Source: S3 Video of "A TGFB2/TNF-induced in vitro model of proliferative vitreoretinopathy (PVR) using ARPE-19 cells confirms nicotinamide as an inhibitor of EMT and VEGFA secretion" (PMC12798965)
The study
The authors treat confluent ARPE-19 cells (a human retinal pigment epithelial line) with the cytokines TGFB2 and TNF, alone or combined ("TNT"), and test what this does to cell shape, matrix, movement and contraction.

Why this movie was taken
It compares nuclear movement in control (left) and TNT-treated (right) cells. Nuclei were stained with Hoechst, imaged with a 4x objective every 20 min, detected with StarDist and linked with TrackMate in Fiji. The nuclei themselves are hidden: only tracks are drawn, each covering the preceding 10 h, so black means no track is drawn there. Track colour is instantaneous speed; the printed bar runs from 0.0 (blue) to 0.7 µm/min (green), although the caption says 0 to 1.0. The printed clock, apparently h:min, runs from 00:00 to 70:00. The companion nuclear movie (S2) began after three days of treatment; whether this one did is not stated. Scale bars 1000 µm.

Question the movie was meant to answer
How do the speed, direction and spatial pattern of nuclear movement compare between control and TNT-treated cells over time?

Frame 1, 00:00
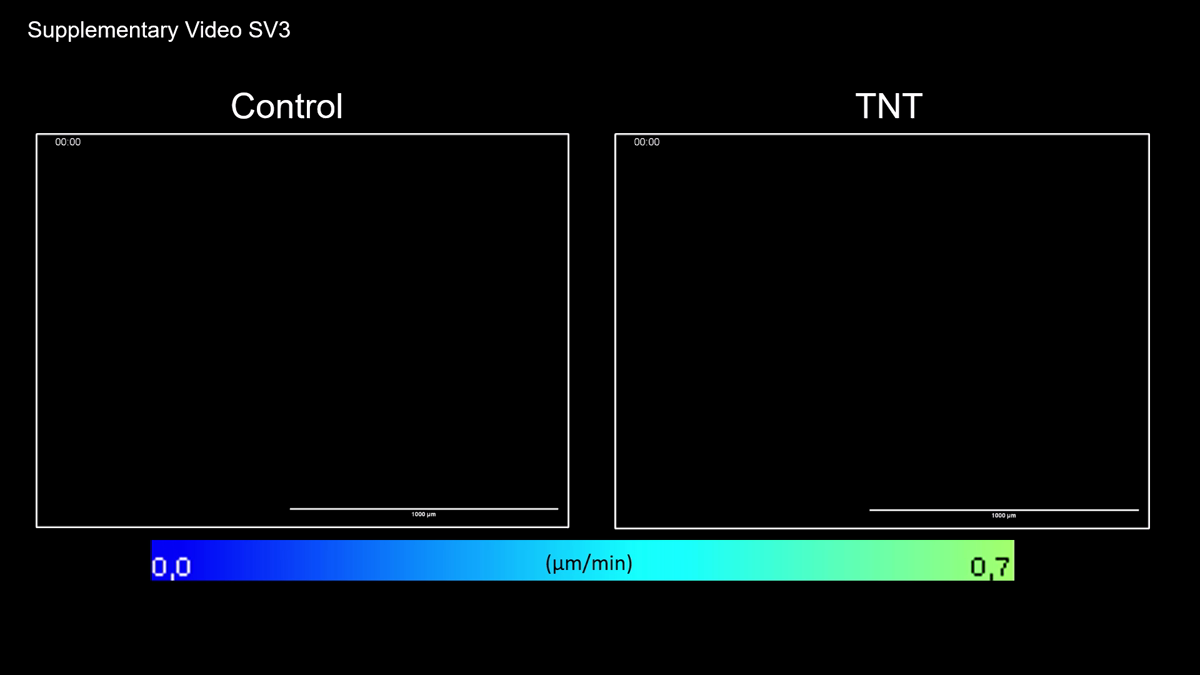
The system is a sheet of ARPE-19 retinal pigment epithelial cells. In the eye, this epithelium is a quiescent monolayer, its cells held by cadherin junctions and a cortical actin belt and anchored through integrins to a basement membrane. Crowding and adhesion normally limit movement to small local shuffles, although ARPE-19 is a less differentiated line and often stays somewhat motile at confluence. In proliferative vitreoretinopathy, displaced pigment epithelial cells become fibroblast-like, deposit matrix and contract. In other work, TGFB2 and TNF together lower E-cadherin, raise fibronectin and smooth-muscle actin, and make ARPE-19 cells gather into piled-up aggregates within 48–72 h (PMC5515442).

The experiment asks whether the combination changes how fast cells travel, how long they hold a direction, and whether neighbours move together. Each nucleus stands in for its cell body, though a nucleus can also shift inside a cell or be carried passively as the sheet is pulled.

At 00:00 neither population has revealed any motion: a track needs at least two linked positions, so both fields are empty. The companion nuclear movie shows these same cells after three days of pretreatment. Both fields start with similar numbers of nuclei, but the control sheet has sparse patches along its sides, so it is not uniformly confluent. The tracks themselves support no difference between conditions yet.

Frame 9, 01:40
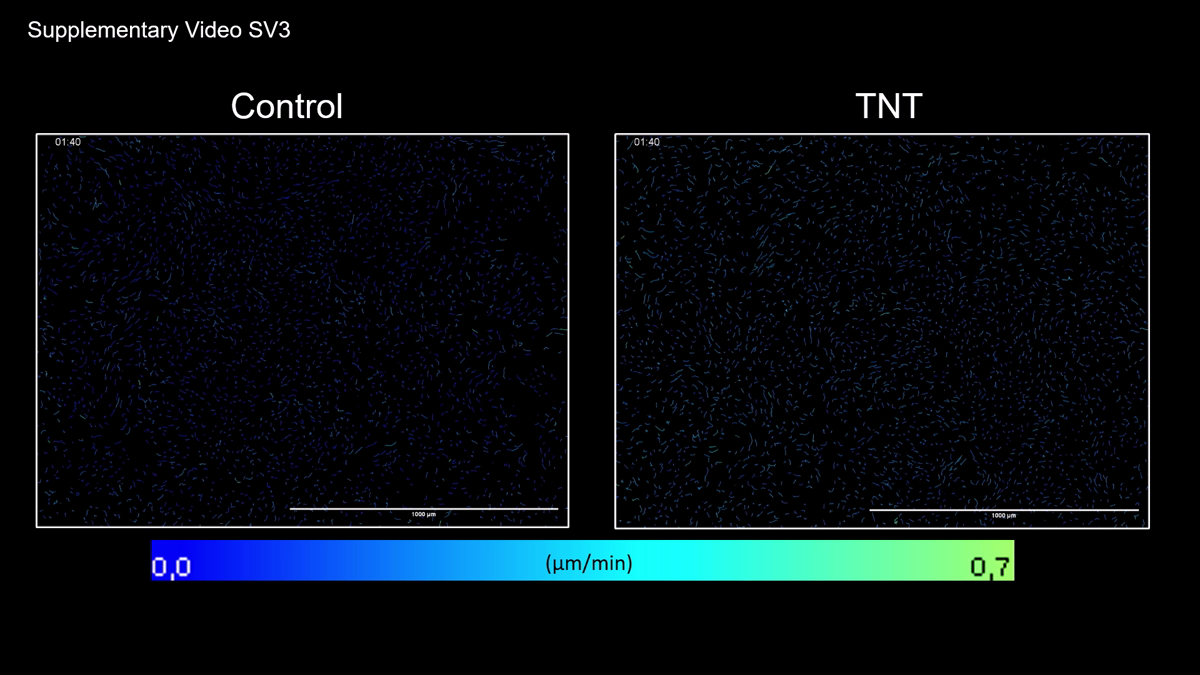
Cells in both sheets are already moving, so crowding has not locked either population in place. Over 100 minutes most nuclei trace short, fairly straight paths of roughly a cell length, about 16 µm, lengthening gradually without a burst. Their orientations vary across each field, which argues against stage drift.

TNT-treated and control cells have so far covered nearly the same ground: treated paths are only about 5% longer. The speed shading makes the treated cells look about twice as fast, but it hardly follows drawn length and is probably averaged over each whole track, later hours included. Three days of cytokines have therefore left these cells only slightly faster at this point, whatever they have done to traction or junctions, which are not visible here.

In both conditions, neighbouring tracks run parallel in small patches. In the companion nuclear movie of the same cells, most such neighbours head the same way, which suggests local mechanical coupling. Control cells move most toward the sides of their sheet, where nuclei are sparse and crowding restrains them less. It is too early to judge persistence or large-scale flow.

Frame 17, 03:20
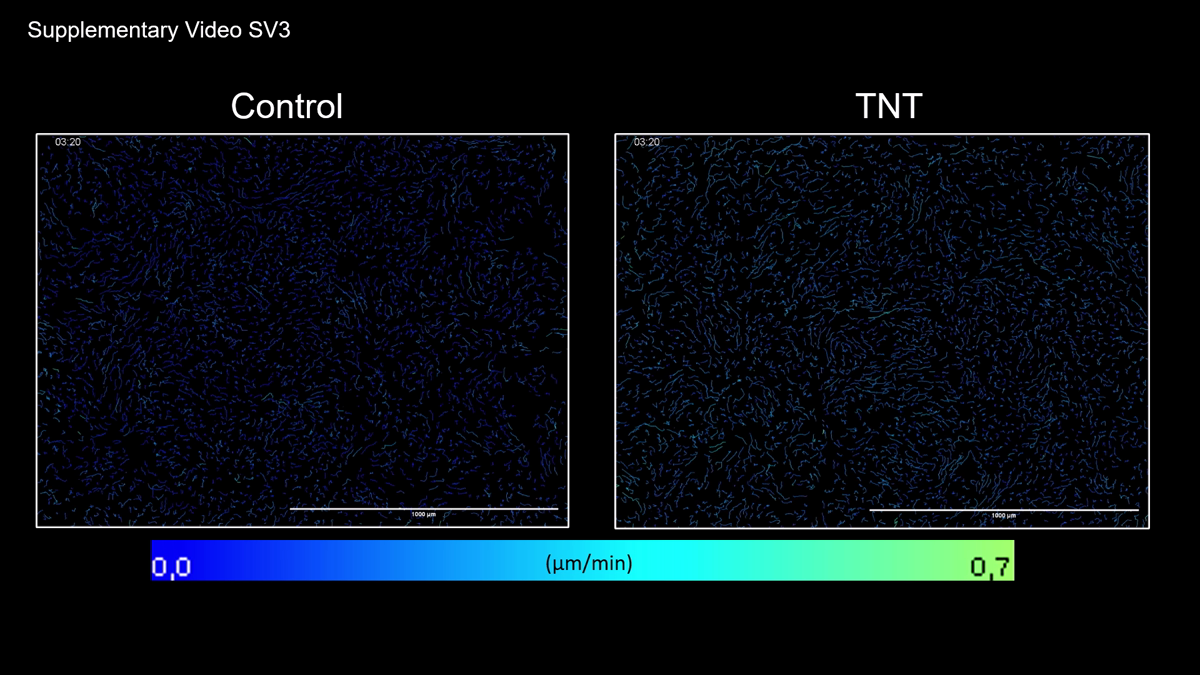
Cells in both sheets keep moving along much the same lines, so part of this motion is persistent migration rather than jostling in place. Many paths extend as straight or gently curved lines, the longer ones reaching several tens of micrometres, while other nuclei still leave only short marks. Longer tracks alone do not mean acceleration, because the 10 h history is still filling.

The TNT-treated cells now begin to pull ahead. Their nuclei step at about 0.2 µm/min while control nuclei stay near 0.17, and their paths, nearly equal in length at first, are becoming visibly longer. Near the sheet's centre, neighbouring paths form sweeping, curved streams several cells wide, with orientation changing smoothly between patches. Control cells also form aligned streams, so local coordination is not unique to treatment.

Neighbours are probably guiding each other through junctional pulling, crowding or the alignment of elongated cells. TNT may add traction or matrix cues, but these tracks cannot separate those causes. Neither sheet shows field-wide flow or convergence on a contracting focus.

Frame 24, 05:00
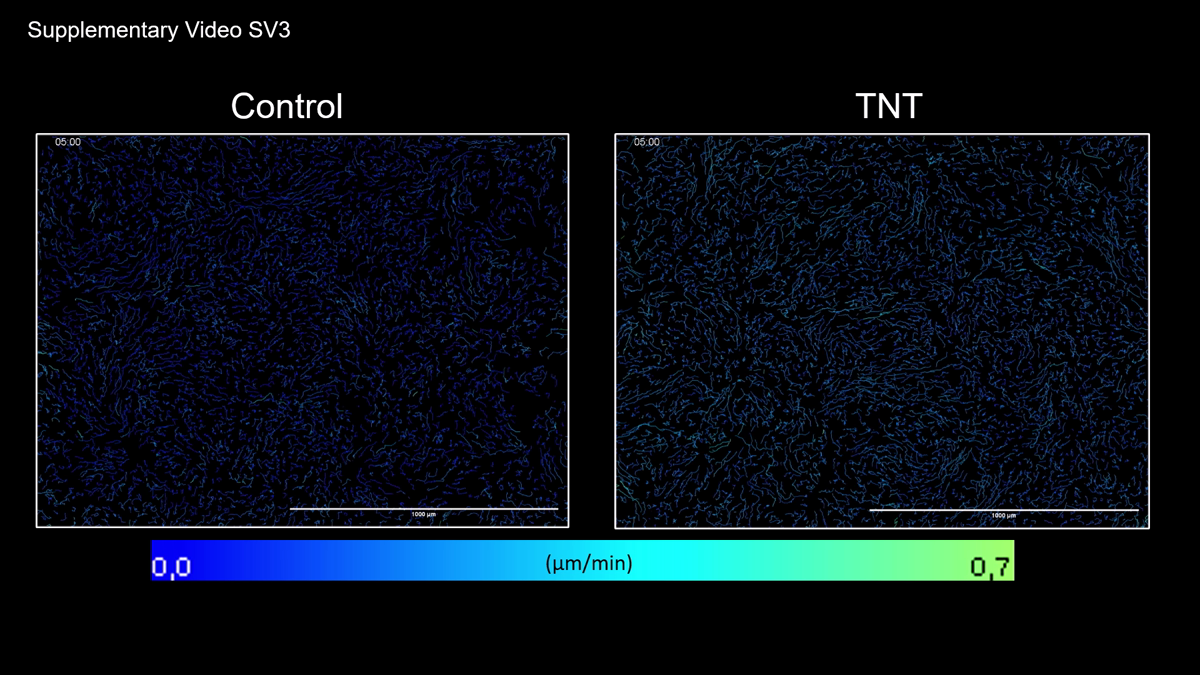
The TNT-treated cells are speeding up while control cells hold steady. Treated nuclei have gone from about 0.17 µm/min at the start to nearly 0.22 now, whereas control nuclei stay near 0.16. Treated streams lengthen rather than dissolve: in the central sweep and the bundle above it, paths extend along the axes they already had, and the longest now reach very roughly 100 µm, several cell lengths. The retained history preserves old segments, but the new portions mostly continue the same lines, so many cells have held their heading for hours.

Control cells also extend their streams. Over three hours the typical net displacement is about 0.6 of the path travelled in both sheets, so the treated cells are moving faster rather than turning less.

Persistence in aligned patches probably reflects stable front–rear polarity reinforced by neighbours; in other work, elongated cells and fibronectin fibres can align one another. Short tracks remain scattered among long ones, either because some cells move little or because tracking links break. There is still no sheet-wide drift or convergence suggesting contraction.

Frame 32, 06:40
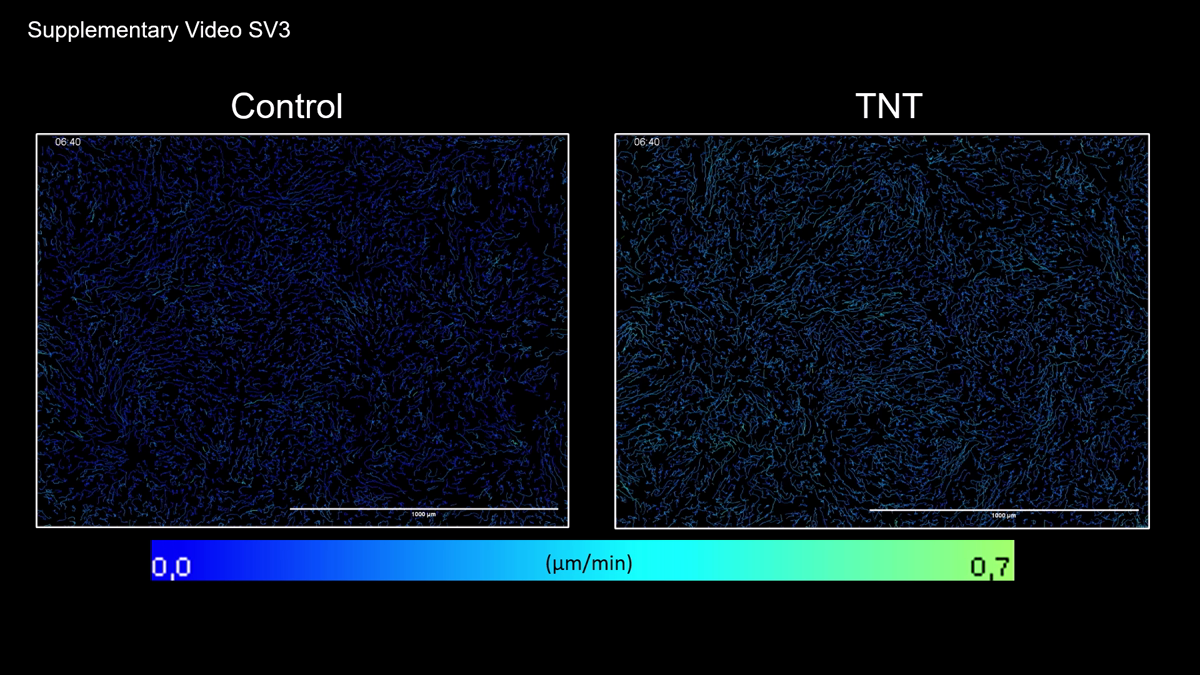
Both sheets continue the same migration, with no new behaviour. In the TNT-treated sheet, the central sweep and the stream toward the lower right lengthen along their existing axes, and neighbouring streams now make a clearer patchwork of aligned domains. That sharpening comes partly from the still-filling history, so it does not by itself show that cells are becoming more ordered.

Treated nuclei step at about 0.22 µm/min, which over 400 min would give nearly 90 µm if they never turned. Only the longest, gently curved paths approach that; the typical nucleus ends up nearer 35–40 µm from its start, so most cells lose much of their travel to turning. Control nuclei lose a similar share, at about 0.16 µm/min. Between treated streams, shorter and more crooked paths suggest that cells turn more or are hemmed in where alignments conflict, although broken links could also shorten them.

So far, speed separates the conditions more clearly than alignment or straightness does. Neither sheet shows convergence that would suggest contraction.

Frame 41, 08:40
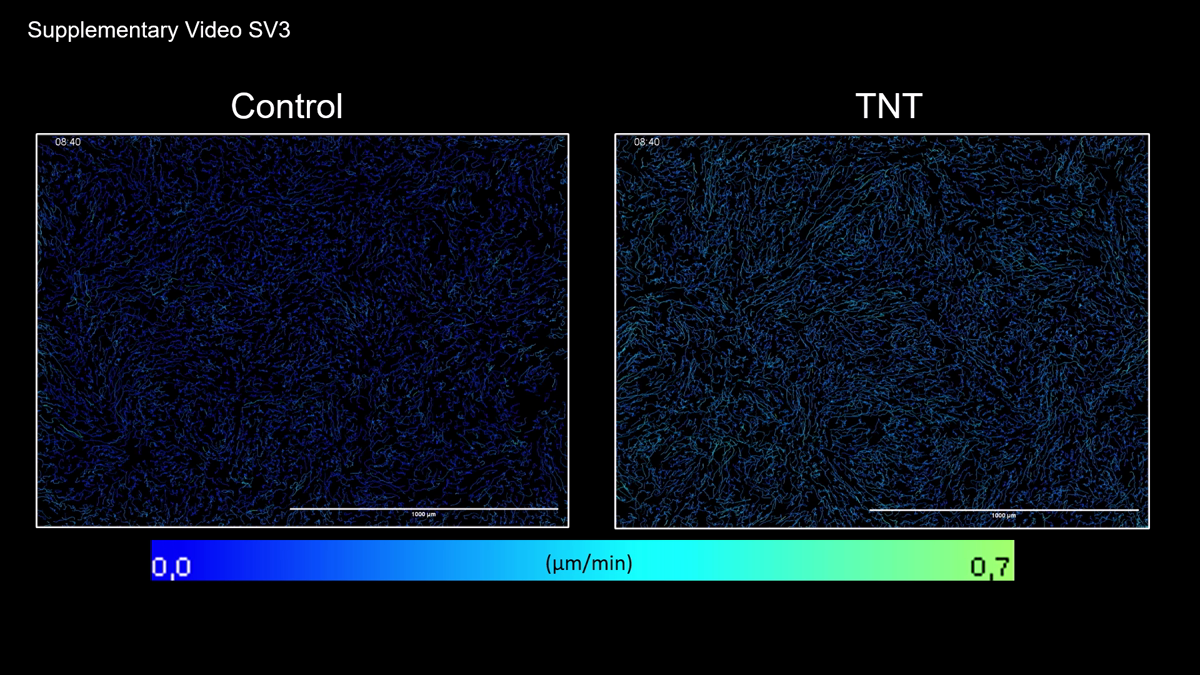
Neither sheet changes its behaviour over these two hours. The TNT-treated cells keep travelling along their established streams, most clearly in the oblique bundle above the centre and the sweep below it, where the longest paths now reach roughly 100–150 µm. New segments mostly extend the old axes, so persistence in these streams now spans much of the recording. Control cells lengthen their paths less, and the speed gap holds, at about 0.22 against 0.16 µm/min.

The treated domains keep their positions and orientations while nuclei move several cell lengths, although retained tracks exaggerate this stability. Cells are probably following a local alignment set by elongated neighbours or oriented matrix. No large track-free areas open behind the streams, partly because traffic is not all one way: in the companion nuclear movie of these cells, about one in five closely aligned treated neighbours was heading the opposite way at 06:00, against about one in eight in control. No contracting focus is visible.

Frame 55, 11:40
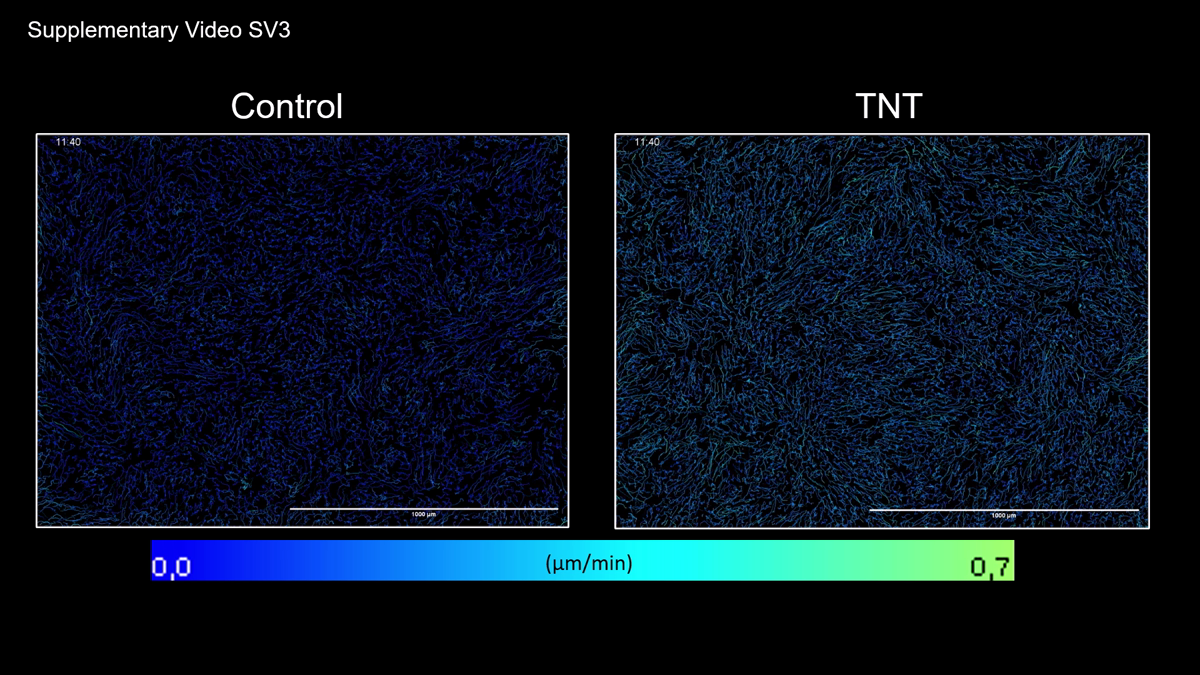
The TNT-treated cells keep moving fast along their streams, and the speed gap widens as control cells begin to slow. Treated nuclei hold about 0.23 µm/min while control nuclei drop below 0.15. The 10 h history filled during this interval and the first 100 minutes have now been dropped, so streams that still hold their axes, including the oblique bundle above the centre and the central sweep, are being renewed rather than merely remembered. This strengthens the case for a lasting local guide, probably elongated neighbours or oriented matrix. The guide sets an axis more than a direction: in the companion nuclear movie, nearly a third of aligned treated neighbours now head opposite ways.

Control cells are not uniformly slow. Along one side of their sheet, a faster stream develops beside a patch with few tracks. The companion movie shows that nuclei are genuinely sparse there, that they drift toward that edge at up to about 0.06 µm/min, and that their number rises. These cells are therefore spreading into open ground, where crowding restrains them less. Neither sheet shows tracks converging on a contracting focus.

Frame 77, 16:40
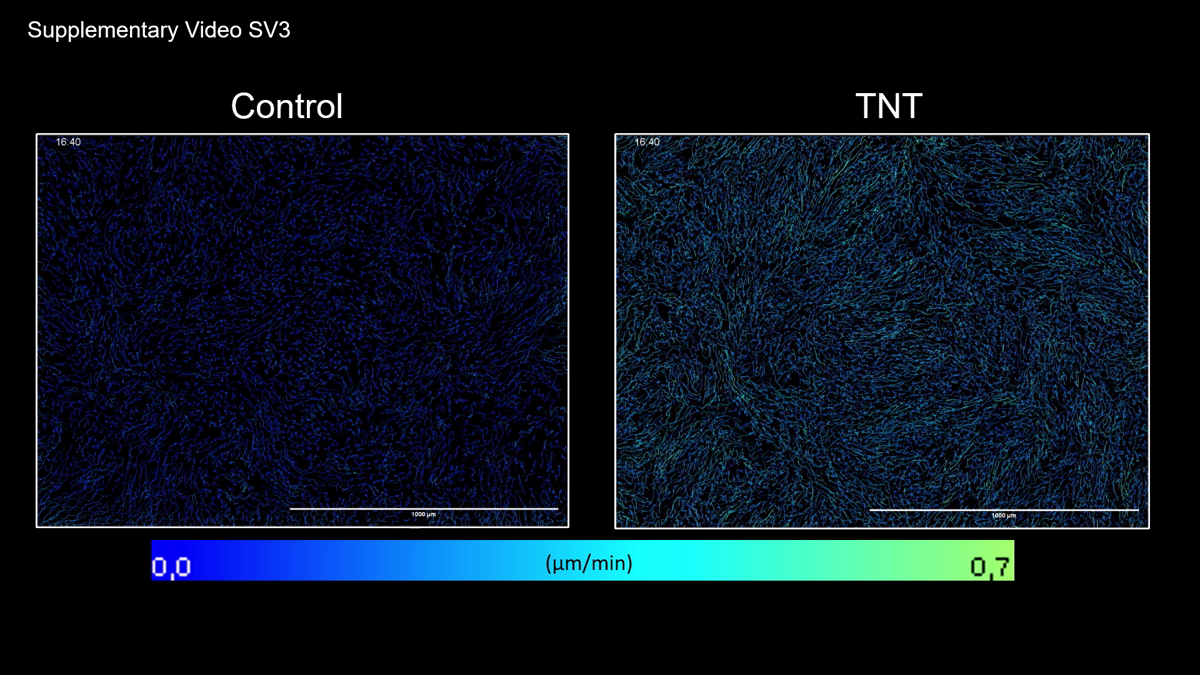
The two sheets are now diverging: control cells slow down while TNT-treated cells gain a little speed. Because the 10 h history was already full at the start of this interval, the change is not simply paths accumulating. Control nuclei fall from about 0.13 to 0.105 µm/min, including the faster stream along the sheet's side, so that burst was temporary. The companion nuclear movie shows about 25% more control nuclei in the field than at the start, so crowding is probably settling these cells; maturing junctions and adhesions could add to it but are not visible.

The treated cells reach about 0.25 µm/min, and their streams gradually join into broader aligned domains, several hundred micrometres across. The oblique bundle above the centre gains faster, straighter paths, and a curved stream sharpens between the left side and the lower centre. Elongated cells that align their neighbours, perhaps with oriented matrix, could produce this coarsening. Nuclei are already becoming denser just below the centre, though no track-free patch has opened there. Nothing converges on a contracting focus.

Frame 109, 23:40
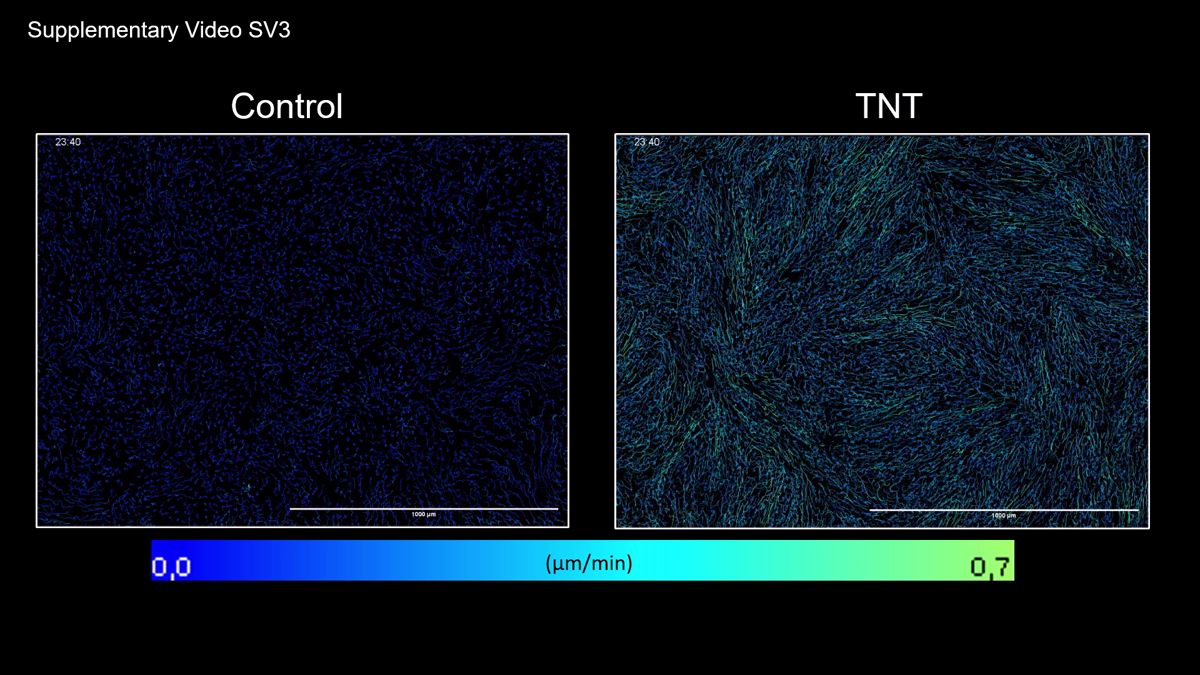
The TNT-treated cells gain order while their speed levels off near 0.25 µm/min, and control cells settle further. Control paths shorten until most nuclei cover little more than a cell length in 10 h, and their streams fade except for weak ones near the lower edge. Crowding and firm adhesion probably now confine these cells to local shuffling.

Treated cells move in distinct bundles: the upper oblique stream, a longitudinal stream on the left and, later, one near the upper right edge. Neighbouring cells share an axis more than before, yet the companion nuclear movie shows about a third of aligned neighbours heading opposite ways, so these are two-way streams rather than a one-way flow. In the left half, three streams increasingly meet at a common node, one from above and two fanning out below. In other work, spindle-shaped cells form such nodes as nematic defects, and in myoblasts and another pigment epithelial line they accumulate and start to layer at stationary ones (PMC10019763). The same nuclei show no clear net inward movement at this node so far. The earlier curved stream is probably one arm of it.

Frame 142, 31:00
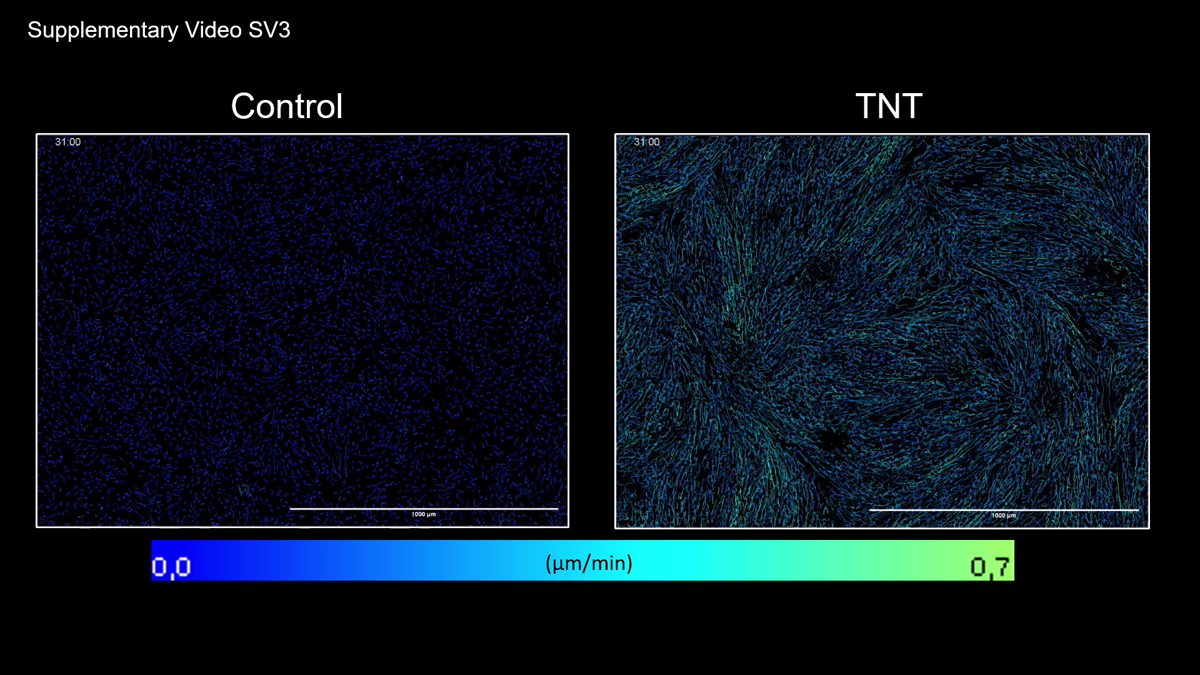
The TNT-treated cells are piling up: discrete track-free patches, roughly 100–200 µm across, open within their streams where nuclei are becoming densest. One below the centre and one toward the right edge appear early and become clearer; another forms above the centre late in the interval. The companion nuclear movie of the same cells shows no holes here. Nuclear signal in these patches is about 1.6 times that of the typical sheet, so the tracks vanish because crowded nuclei can no longer be separated and linked. In other work, the same two cytokines make ARPE-19 cells gather into piled-up aggregates (PMC5515442), and these are probably their beginnings. The signal below the centre was already high before its tracks failed, so each patch marks crowding that has passed a tracking limit rather than the moment a pile starts.

Treated cells keep their domains but no longer gain speed overall, easing slightly below 0.25 µm/min: the upper oblique bundle and central sweep lose some of their fastest paths, while the left longitudinal stream stays fast. Control cells settle further, their last lower-edge streams nearly gone and no comparable patches evident.

